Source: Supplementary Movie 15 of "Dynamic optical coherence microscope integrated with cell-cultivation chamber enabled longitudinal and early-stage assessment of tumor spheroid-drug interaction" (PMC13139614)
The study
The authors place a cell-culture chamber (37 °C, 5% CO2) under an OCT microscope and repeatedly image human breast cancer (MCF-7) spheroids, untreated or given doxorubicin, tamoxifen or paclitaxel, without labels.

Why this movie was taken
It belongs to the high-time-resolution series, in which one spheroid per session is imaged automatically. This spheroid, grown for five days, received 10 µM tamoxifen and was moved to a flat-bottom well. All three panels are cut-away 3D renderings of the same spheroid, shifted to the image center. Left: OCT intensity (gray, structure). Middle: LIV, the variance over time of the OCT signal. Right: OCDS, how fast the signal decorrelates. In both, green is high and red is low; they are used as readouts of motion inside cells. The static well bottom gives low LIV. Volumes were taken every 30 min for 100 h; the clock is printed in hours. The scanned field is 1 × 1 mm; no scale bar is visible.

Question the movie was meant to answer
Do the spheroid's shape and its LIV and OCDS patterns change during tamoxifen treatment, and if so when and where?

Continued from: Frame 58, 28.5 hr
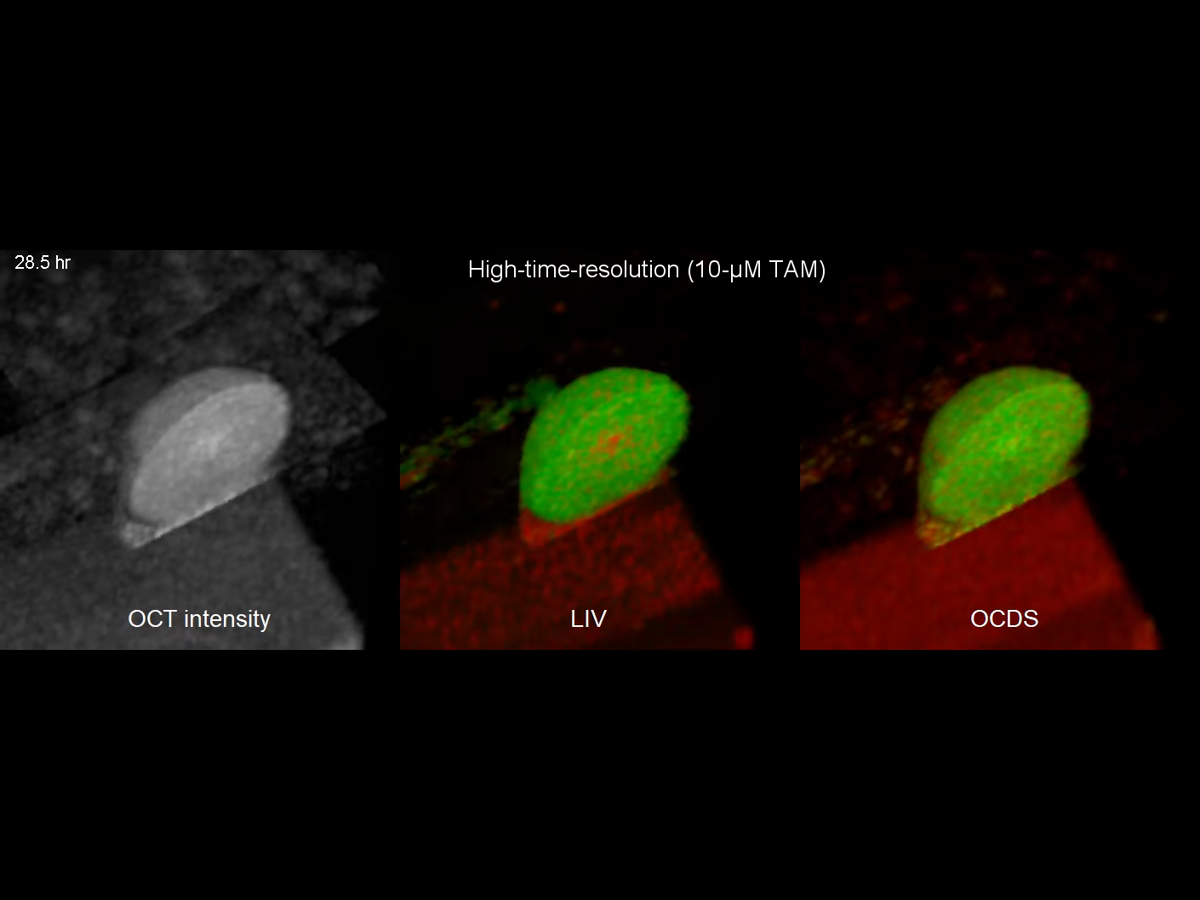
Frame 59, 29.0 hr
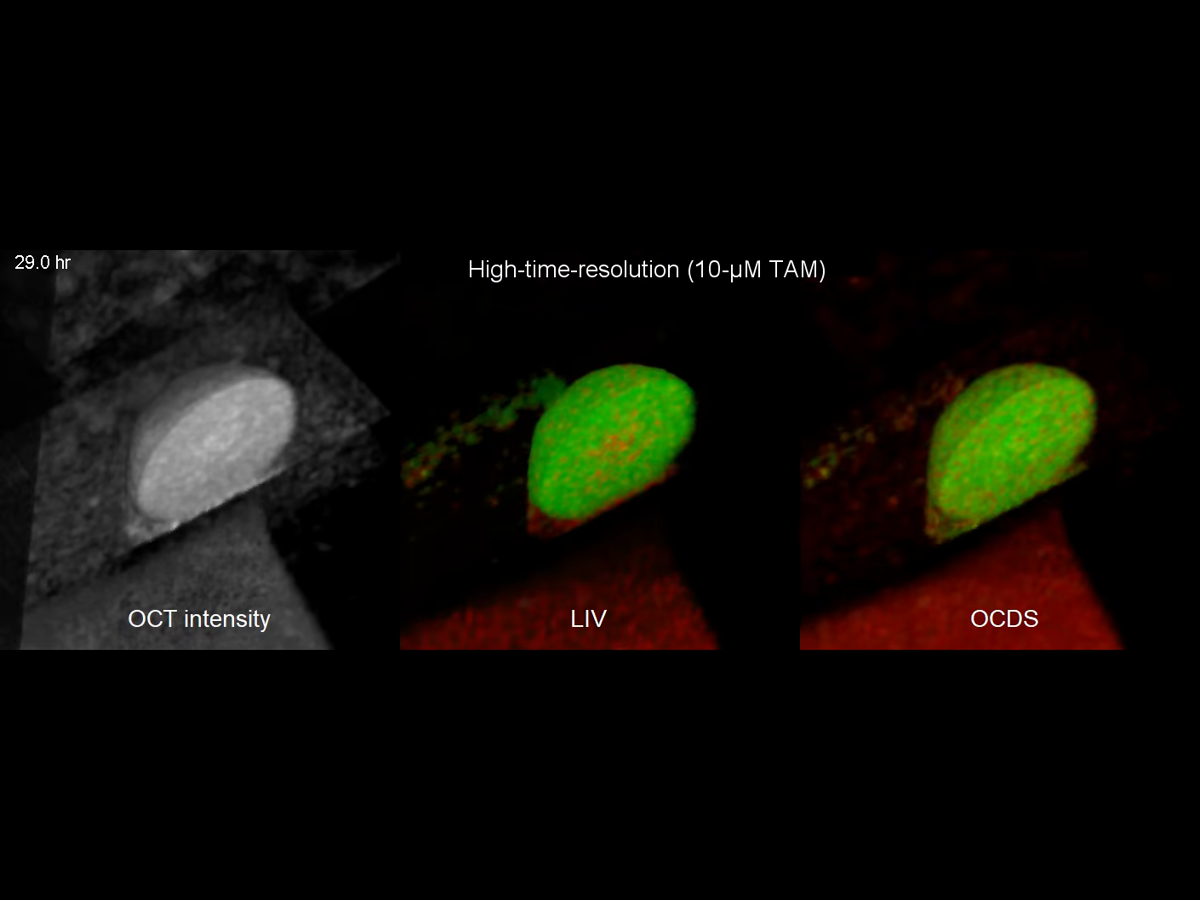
The spheroid's cells show no convincing new response to tamoxifen over this half hour. The mass stays smooth and cohesive, and LIV remains high out to the drug-exposed rim, so the outer cells are still moving their contents more than a day into treatment.

At the center, the tight low-LIV patch loosens again into specks among active cells. It therefore fails the persistence test: the core did not re-form at 28.5 hr. Nearly still cells or remnants probably remain mixed with active ones, and small shifts in the cut change how clustered they look.

The whole section turns brighter in OCT intensity in this single step, just as the dark band returns above the well bottom. Center and rim brighten together, so this is a change in sample position or signal level, not cells condensing. OCDS in the outer cells does not change with it, and no slowing of their motion is apparent.

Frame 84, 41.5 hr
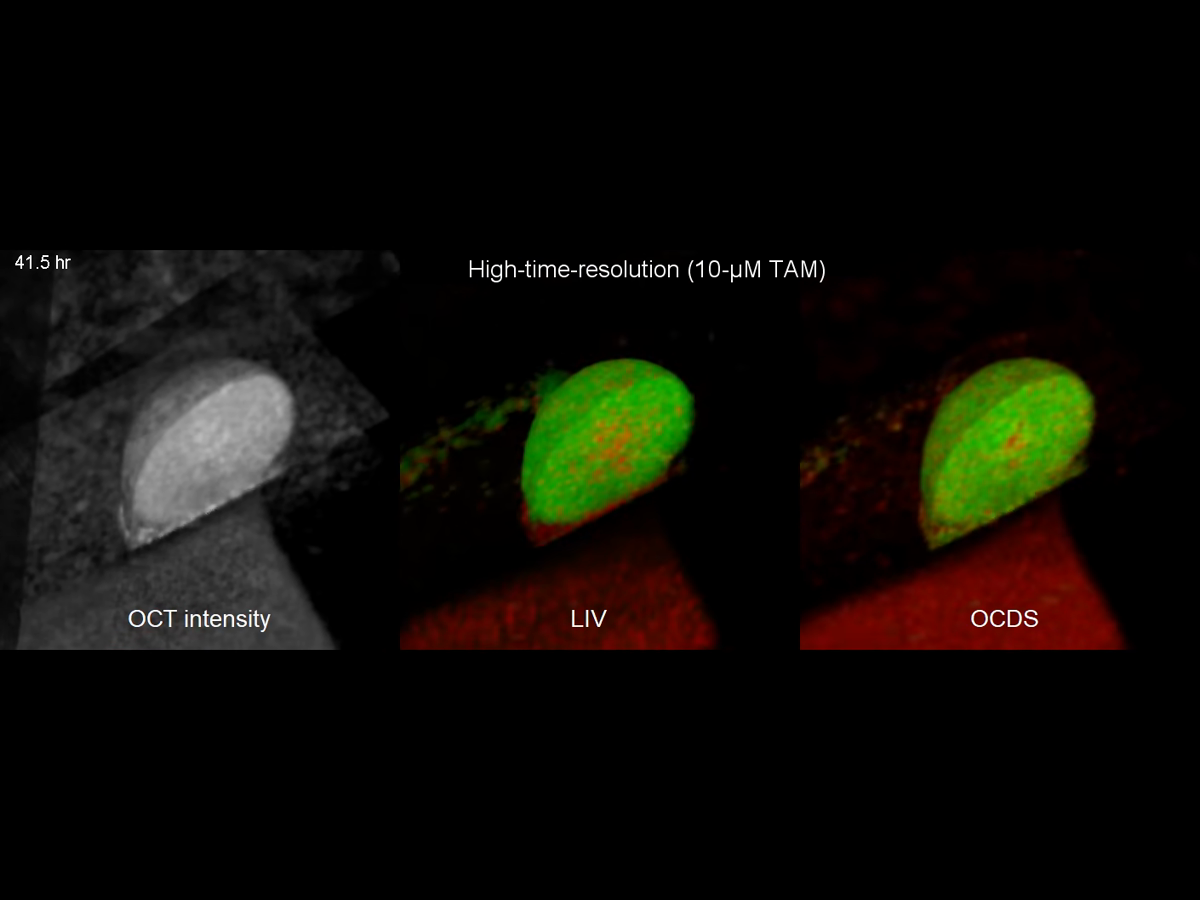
The cells at the spheroid's center are now slowing as a group, while the drug-exposed outer cells stay active. A faint low-OCDS spot appears at the center from about 33 hr, is distinct by 36 hr and is still there, slightly broader, at 41.5 hr. The low-LIV specks gather more widely around the same place, so this passes the persistence test that the 28.5 hr patch failed. A jump in signal from the well bottom at 37.5 hr is brief and cannot explain it.

Motion is thus being lost from the inside, which fits starvation or hypoxia in a mass that has kept growing: its outline is about 15% wider than at the start. Tamoxifen is not needed to explain it. In untreated spheroids of the same study such a spot appears at about 25 hr (Supplementary Movie 13) and 80 hr (Supplementary Movie 9), and in other work untreated MCF-7 spheroids also have a low-signal, probably necrotic center that enlarges with time [PMC10858208].

The outer cells keep high LIV and their OCDS is near its highest so far. The outline stays smooth, with no shedding, and OCT intensity shows only diffuse central brightness.

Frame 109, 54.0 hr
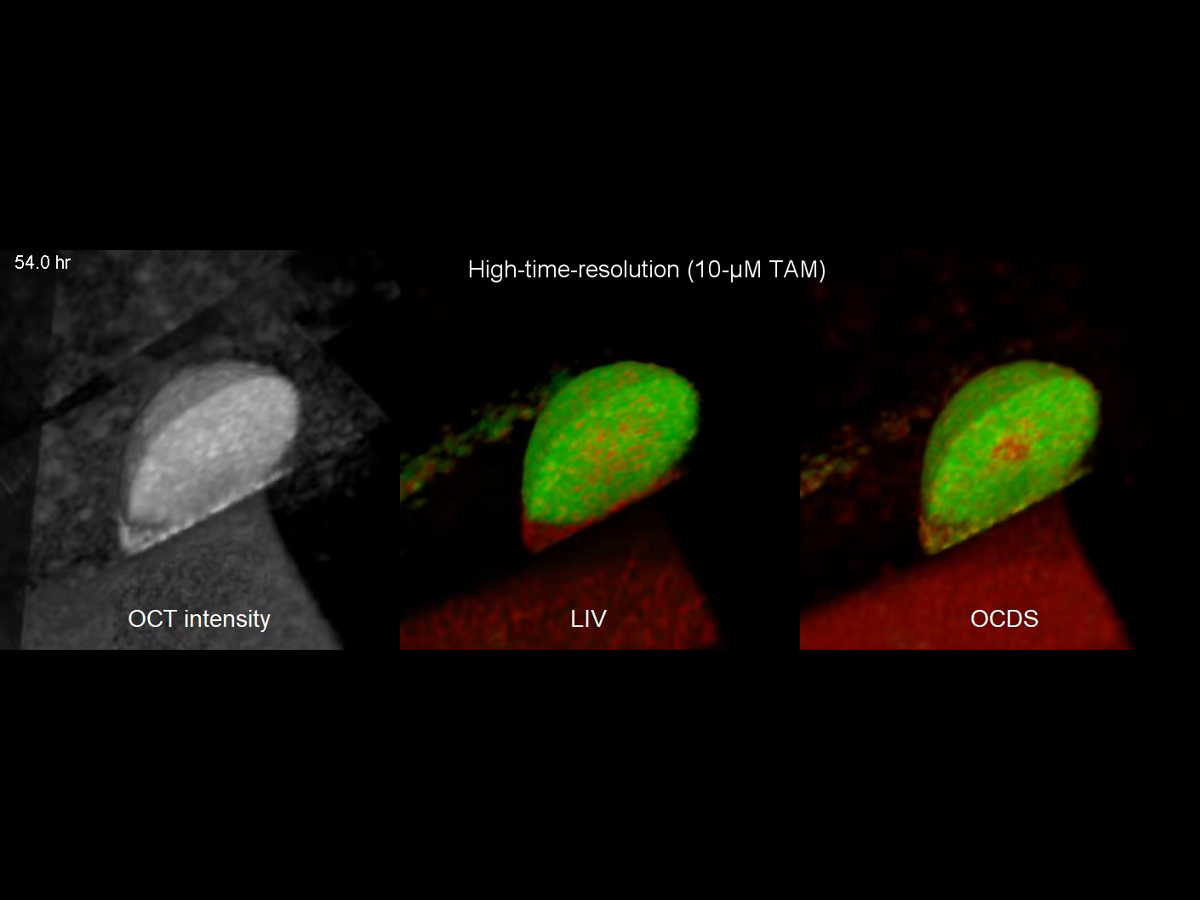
The spheroid's central cells keep losing internal motion, slowly and from the inside outward. The low-OCDS spot persists from 41.5 hr, blurs slightly at 48 hr while the well-bottom signal is also shifted, then is broader and denser from 50 to 54 hr. Low-LIV specks reach well beyond it, more widely scattered by 54 hr. Probably the central cells are slowing most uniformly, with weakened cells mixed among active ones around them. OCT intensity shows no sharply bounded core, so condensed necrosis is not evident.

Worsening oxygen and nutrient shortage fits this position, because the mass is still enlarging, to nearly 20% wider than at the start. The study's untreated spheroid (Supplementary Movie 13) already has a larger slow core at this age, so supply alone could account for it. That spheroid has also widened more, so tamoxifen may be holding growth back here.

The outer cells still have mostly high LIV and OCDS, and the main mass stays cohesive. The low-LIV clump at the base looks larger from about 48 hr, but a similar wedge lies at the base of the untreated spheroid, so it is poor evidence for drug-induced shedding.

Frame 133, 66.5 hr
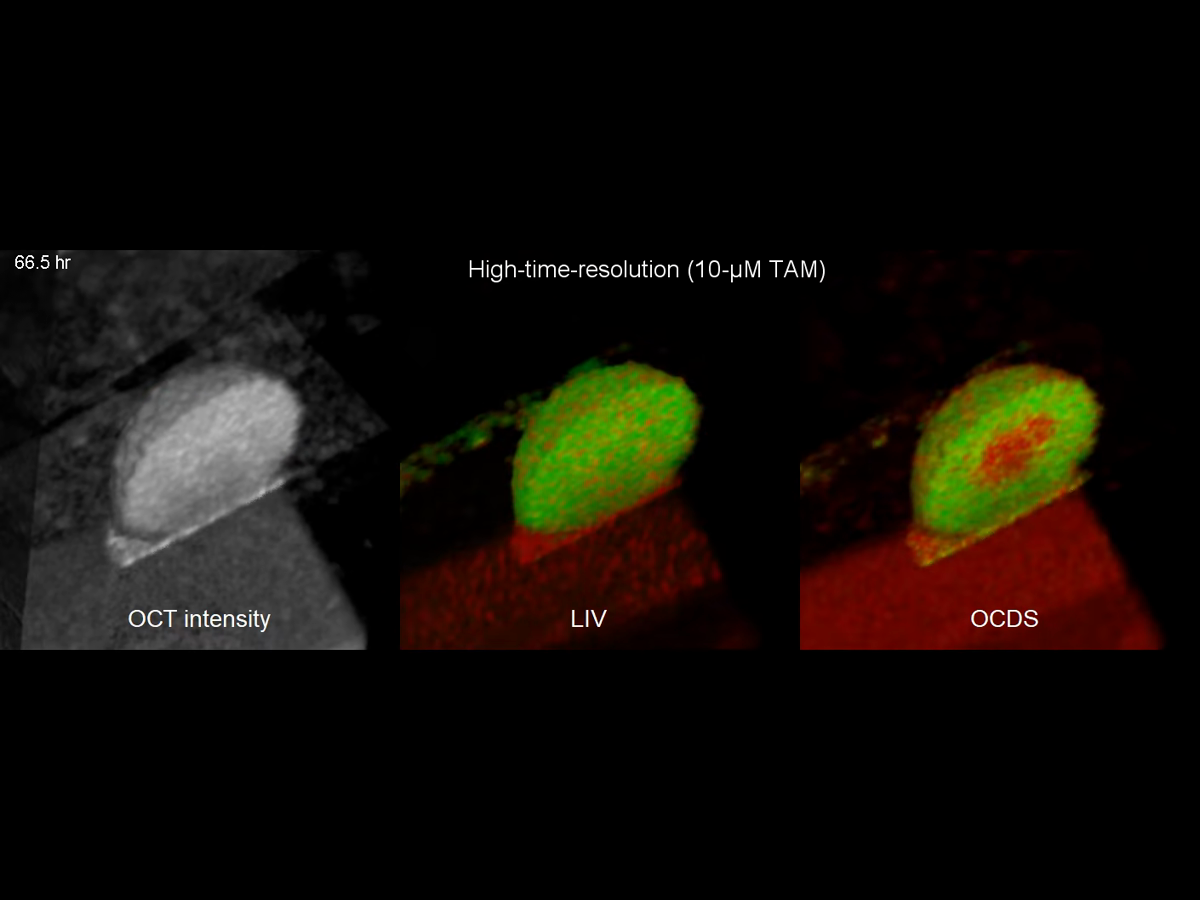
The drug-exposed surface cells now begin to fail while the slow center widens. OCDS at the outer rim, steady for two days, starts to fall between 55 and 60 hr and keeps falling to 66.5 hr, mostly to intermediate values with some low flecks. Over the same hours the outline, smooth until about 54 hr, becomes visibly roughened, so outer cells may be loosening or blebbing. Untreated spheroids of the same study keep their rim OCDS, so this is the first change that points to tamoxifen itself, perhaps through membranes or mitochondria.

The low-OCDS core grows from about 4% to over a quarter of the section and elongates along the spheroid's long axis, which fits tissue farthest from the medium running short of supply. The fast shell between core and surface is thinning from both sides.

LIV does the opposite in the center: it climbs toward the level of the outer cells, while theirs slips, until the old low-LIV zone is hardly visible. Central motion is therefore slow but not absent, or dying contents are drifting loosely. An untreated spheroid can also show a slow core without a low-LIV core (Supplementary Movie 9), so that mismatch is not specific to the drug. OCT intensity still shows no sharply bounded core.

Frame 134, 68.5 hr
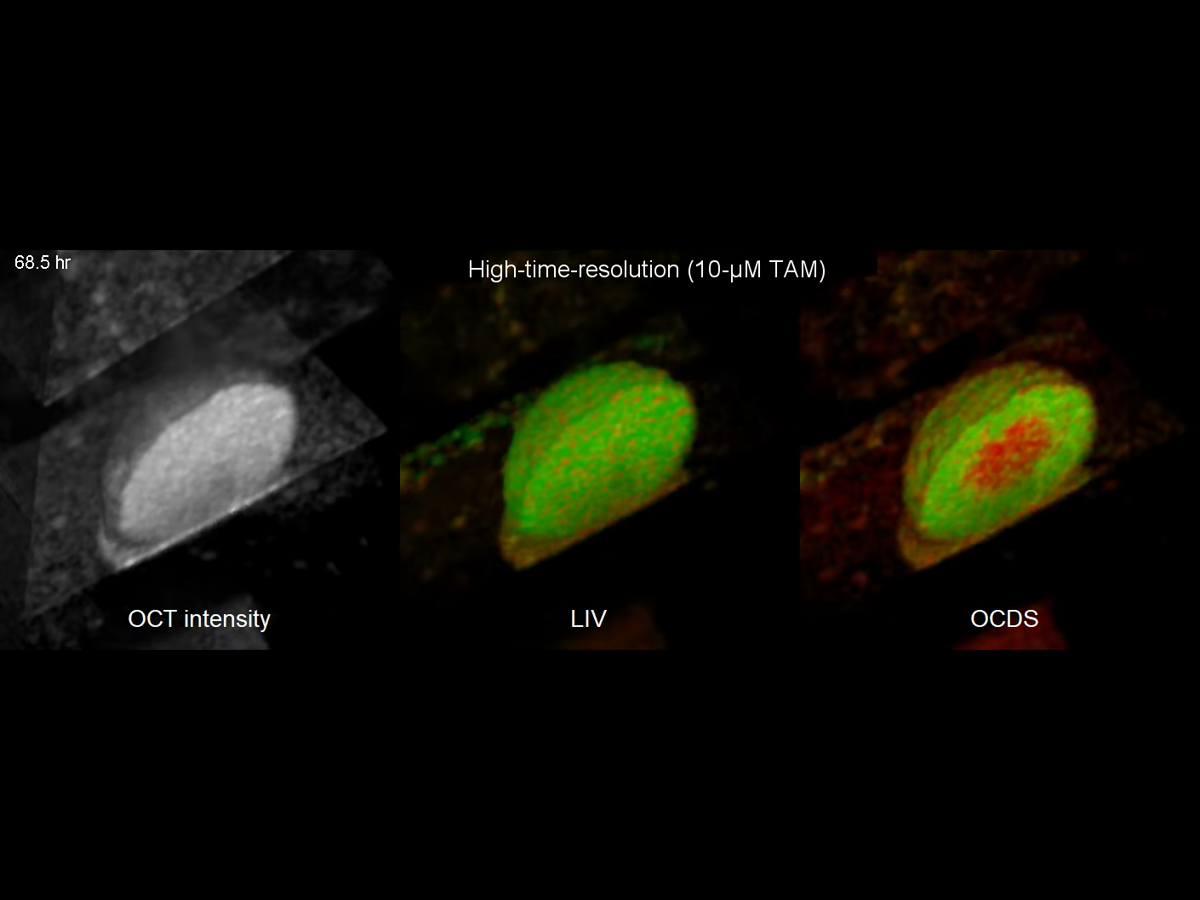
The spheroid's central cells stay slowed from 66.5 to 68.5 hr; the clock skips the volumes in between. The low-OCDS core keeps its place and elongated shape and looks slightly fuller, although the well bottom drops out of view and the signal from the medium changes at the same time. Its small gain continues the growth of the previous hours, so it is probably real. LIV still shows only scattered low specks and OCT intensity no bounded core, so slow residual motion remains more likely than a fully still, condensed center.

Between core and surface, the cells keep a continuous high-OCDS shell, as expected where oxygen and glucose still reach. The outer surface shows dull, intermediate-OCDS streaks instead of distinct flecks, but its OCDS has not recovered, and haze over the spheroid blurs the outline. The smoother look is therefore no evidence that the surface cells have healed.

The upper part of the section is brighter in OCT intensity than before. Dying cells can scatter more strongly, but with the well bottom lost from view this could equally be a change in signal level.

The basal clump's LIV rises to intermediate along with the shift, so revival of its cells is unlikely.

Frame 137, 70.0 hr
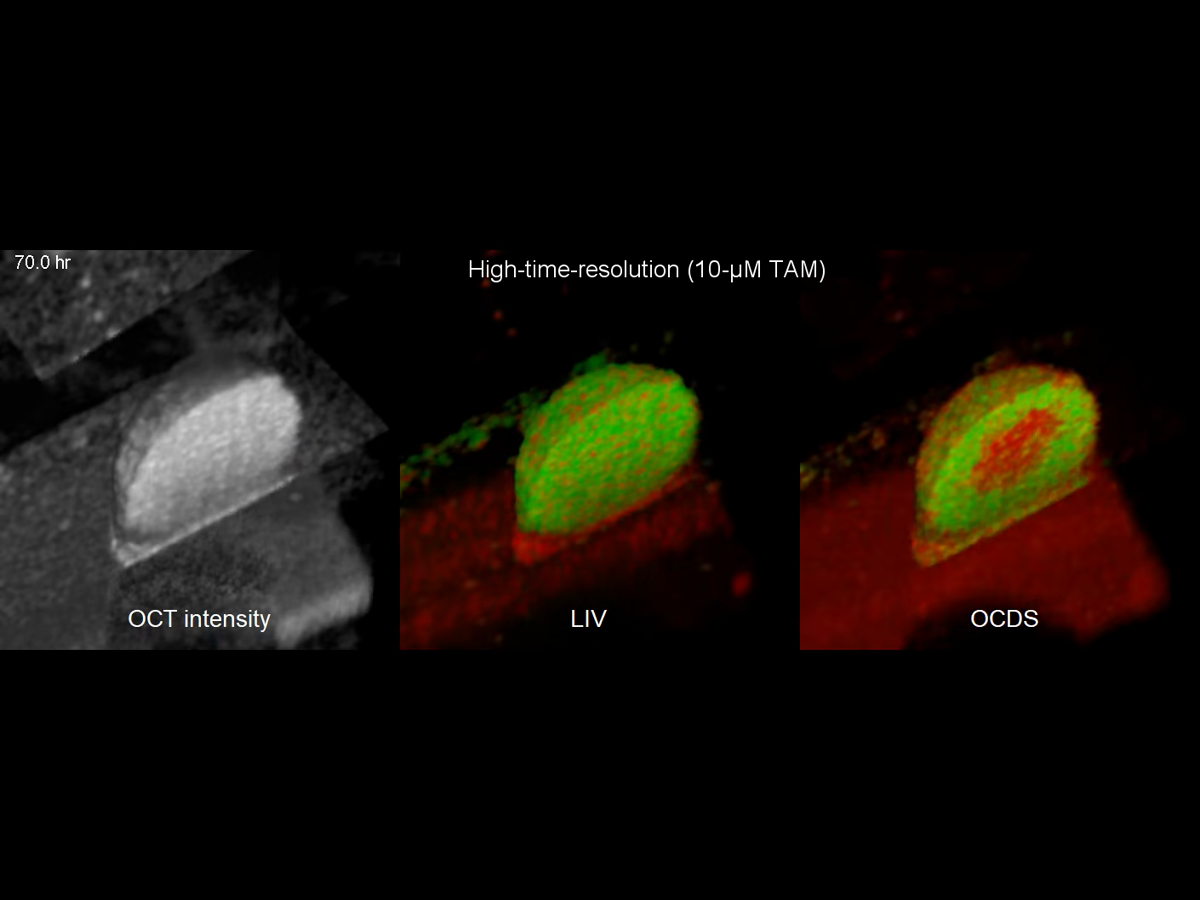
The spheroid's tissue is becoming more opaque while its surface cells lose fast motion. In OCT intensity the outer, upper part of the section brightens further, and when the well bottom returns at 69.5 hr a dark shadow lies on it beneath the spheroid that was not there at 66.5 hr. More light is evidently scattered or absorbed on the way down, which fits cells rounding, fragmenting or condensing, though the movie cannot say which.

At the drug-exposed surface OCDS falls clearly over this interval, from intermediate streaks to distinct low flecks, and LIV shows scattered low specks. The haze and changed sample position may exaggerate this, but it continues the decline that began before 60 hr.

The low-OCDS core keeps its position and elongated shape and is slightly larger than at 68.5 hr, while the high-OCDS shell around it thins. LIV remains mostly high in the center, so those cells or their contents probably still move, only slowly.

The basal clump drops back to low LIV by 69.0 hr, before the well bottom reappears, confirming that its rise was transient and supporting dead cells or debris. The main mass stays cohesive.

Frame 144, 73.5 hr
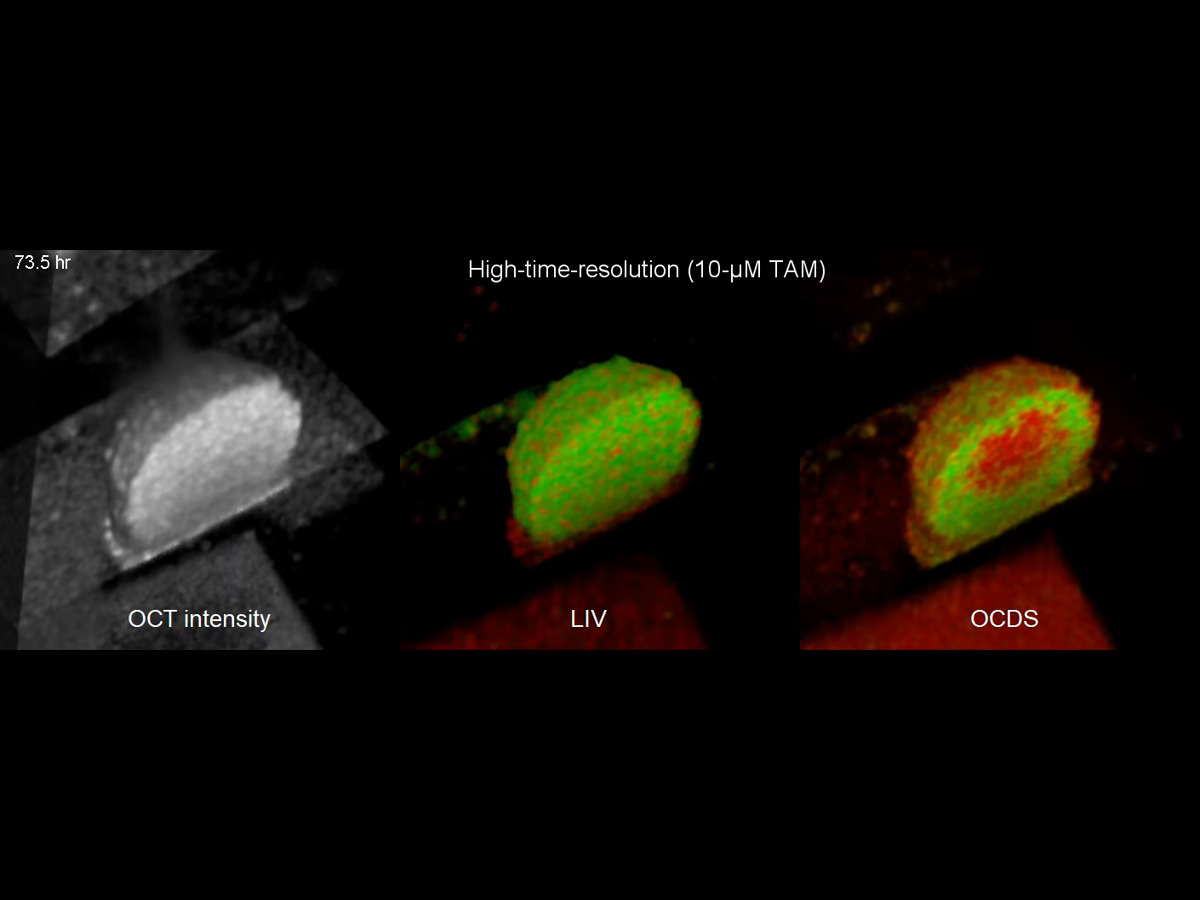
The spheroid's central cells remain slowed, and the slow region widens to nearly half of the section. From 71 hr the low-OCDS core is fuller, and by 72 to 73.5 hr it reaches closer to the medium-facing side, thinning the high-OCDS shell there. Its edge stays ragged, which probably means cells are slowing patchily rather than along a sharp front. LIV is still mostly high with scattered low specks, so slow movement remains more likely than complete stillness.

The shell is thinner on the medium-facing side than against the plastic, the reverse of what diffusion alone should leave, so starvation remains plausible but incomplete. Drug acting from the surface inward would thin the exposed side. The comparison is weakened by the optics: the upper tissue still brightens in OCT intensity, the shadow under the spheroid deepens, and weak signal at depth may raise OCDS in the basal layer.

Cells at the drug-exposed surface show commoner low-OCDS flecks from about 71 hr. These precede the dark band above the well bottom at 73.5 hr, so that shift did not create them. This strengthens the case for outer-cell weakening, possibly from tamoxifen, while the main mass stays cohesive.

